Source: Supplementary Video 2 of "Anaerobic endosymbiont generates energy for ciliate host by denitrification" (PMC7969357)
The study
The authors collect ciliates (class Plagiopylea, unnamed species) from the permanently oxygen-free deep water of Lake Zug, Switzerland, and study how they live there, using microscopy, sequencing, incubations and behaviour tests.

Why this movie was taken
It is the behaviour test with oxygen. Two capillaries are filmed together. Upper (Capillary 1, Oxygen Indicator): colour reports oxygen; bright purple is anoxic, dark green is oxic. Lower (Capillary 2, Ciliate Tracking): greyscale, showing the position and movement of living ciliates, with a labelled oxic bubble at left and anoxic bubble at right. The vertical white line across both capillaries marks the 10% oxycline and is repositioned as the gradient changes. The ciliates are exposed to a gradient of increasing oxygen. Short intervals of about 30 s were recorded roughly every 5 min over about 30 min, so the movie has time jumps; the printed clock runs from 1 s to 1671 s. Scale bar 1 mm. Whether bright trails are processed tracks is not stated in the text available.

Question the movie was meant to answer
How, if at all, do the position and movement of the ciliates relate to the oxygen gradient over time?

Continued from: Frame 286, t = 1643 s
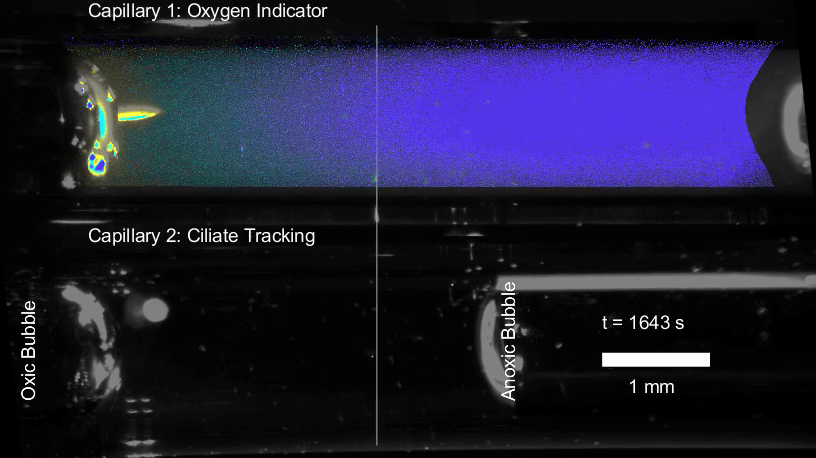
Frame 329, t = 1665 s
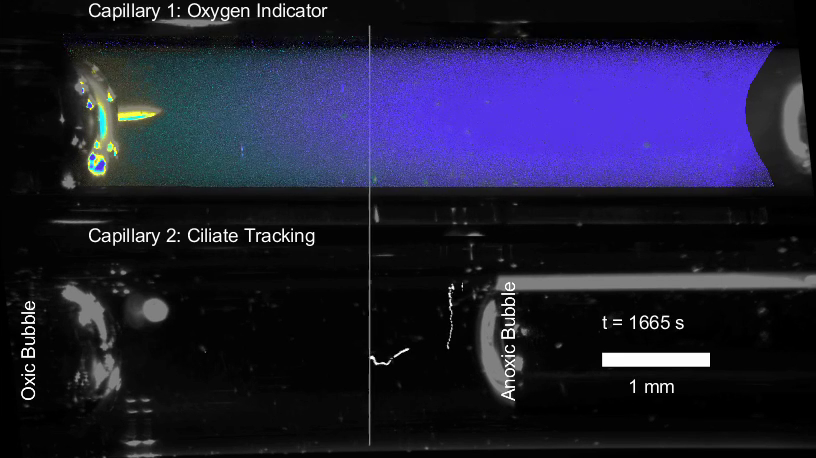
At least two ciliates are still motile after nearly 28 minutes. One leaves the oxycline for lower oxygen, so the faint point I thought might be debris at 1643 s is a live cell. It hardly moves until about 1647 s, then makes a short zigzag, crosses the line near 1650 s and swims about 0.35 mm into the refuge at roughly 0.02 mm/s. It shows no sharp reversal on leaving, and it started within about 0.05 mm of a line that itself jitters by as much, so this is a retreat from the boundary rather than an escape from deep oxic water.

The second cell lingers near the side wall, then from about 1654 s swims some 0.5 mm across the capillary, roughly parallel to the oxycline and at nearly constant oxygen, at about 0.045 mm/s. That matches many earlier speeds, so a long stay in the narrowing refuge has not impaired swimming in every cell. No new oxic-side track appears, but two cells give only modest support for avoidance.

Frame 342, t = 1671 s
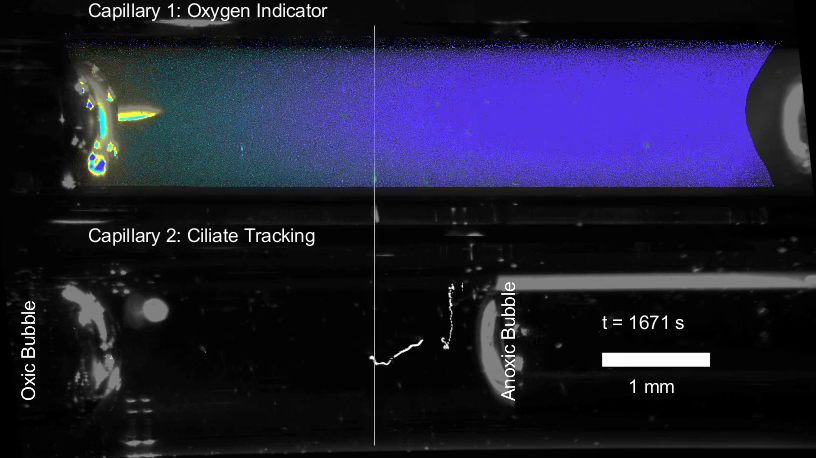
The two trackable ciliates are still motile as the recording ends, and both remain in low-oxygen water. The cell that left the oxycline continues almost straight for another 0.15 mm or so at about 0.025 mm/s, reaching roughly 0.45 mm inside a line that only jitters. Its sustained course makes retreat more convincing than a brief wobble at the boundary, though chance cannot be excluded. The second cell ends its run across the capillary and turns within about 0.1 mm, some 0.65 mm inside the line and 0.3 mm from the anoxic bubble, with no wall close. Turning therefore also occurs without a nearby oxygen boundary.

Over the whole movie, tracked cells stayed mostly on the low-oxygen side as that zone shrank, despite several excursions into oxic water. This fits leaky avoidance, probably a biased random search rather than continuous steering. Fewer cells are tracked than at the start, but their fate is unknown, and the movie shows no oxygen-free control to exclude attraction to the bubble.

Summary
These plagiopylean ciliates swim with cilia and turn often, so the population can redistribute in minutes without a shared heading. At 1 s about a dozen bright bodies, probably mostly cells, lay mainly in low-oxygen water about 1.8 mm long. By 22 s their tracks looped, reversed and crossed throughout it. As oxygen spread, the 10% oxycline advanced about 0.45 mm in each of the first two gaps, then slowed, leaving a refuge just under 1 mm long by 1643 s.

Most tracked cells stayed in that refuge. One slipped out of oxic water at about 344–347 s and another at about 672 s. Others swam the wrong way: one reached about 1 mm into oxic water before a U-turn (681–685 s), and another was still heading inward at 1014 s. By 1336 s at least five cells were motile, all in the refuge. At about 1650 s one cell left the oxycline, and by 1671 s two remained trackable, both in low oxygen.

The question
The movie answers this partly. Position is related to oxygen: tracked cells stay mostly beyond the advancing oxycline (1, 351, 1336 and 1671 s), and some cross back to low oxygen (351, 679, 1665 s). The boundary leaks most in the middle: about a third of the trail drawn at 658–686 and 986–1014 s lies on the oxic side, against less than a tenth earlier and almost none from 1315 s.

The movement rule is unresolved. Cells turn on both sides of the line and well inside the refuge. The fastest runs (0.07–0.11 mm/s) occur only in low oxygen, while oxic-side tracks stay near 0.02–0.06 mm/s, but slow cells also occur in low oxygen. A biased random search is my best guess. Few cells, unrecorded gaps, cells lost from view, oxygen inferred from a neighbouring capillary and no oxygen-free control leave chance, attraction to the bubble or selective loss of oxic-side cells possible.

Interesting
1. Stray cells keep swimming for tens of seconds up to about 1 mm into oxic water (686, 1014 s), so short exposure may be tolerated. The symbiont known from this lake's plagiopyleans lacks an oxygen-respiring enzyme (PMC11549363), so any protection would probably come from other enzymes. Motility is fairly certain; the cause is a guess. Test: step the oxygen, then follow motility, survival and symbiont activity.

2. Cells often cluster well beyond the 10% line, near the anoxic bubble (351, 658, 986 s). They may respond to oxygen below 10%: in the lake, such cells are typically absent above about 10 µM oxygen (PMC13037464), roughly 3% of air saturation. The bubble surface could also hold them. The clustering is moderately sure, since tracking stops just short of the bubble from 986 s on. Test: measure oxygen beside the cells with microsensors, and use gradients without bubbles and oxygen-free controls.

3. Early cells reach about 0.1 mm/s, whereas several late ones average about 0.02 mm/s (1336–1343 s). This could reflect energy stress or cumulative oxygen damage. I am unsure: other late cells reach 0.04–0.05 mm/s (1318–1332 and 1654–1664 s), and out-of-plane swimming hides speed. Test: 3D tracking with anoxic time controls, then restored anoxia.

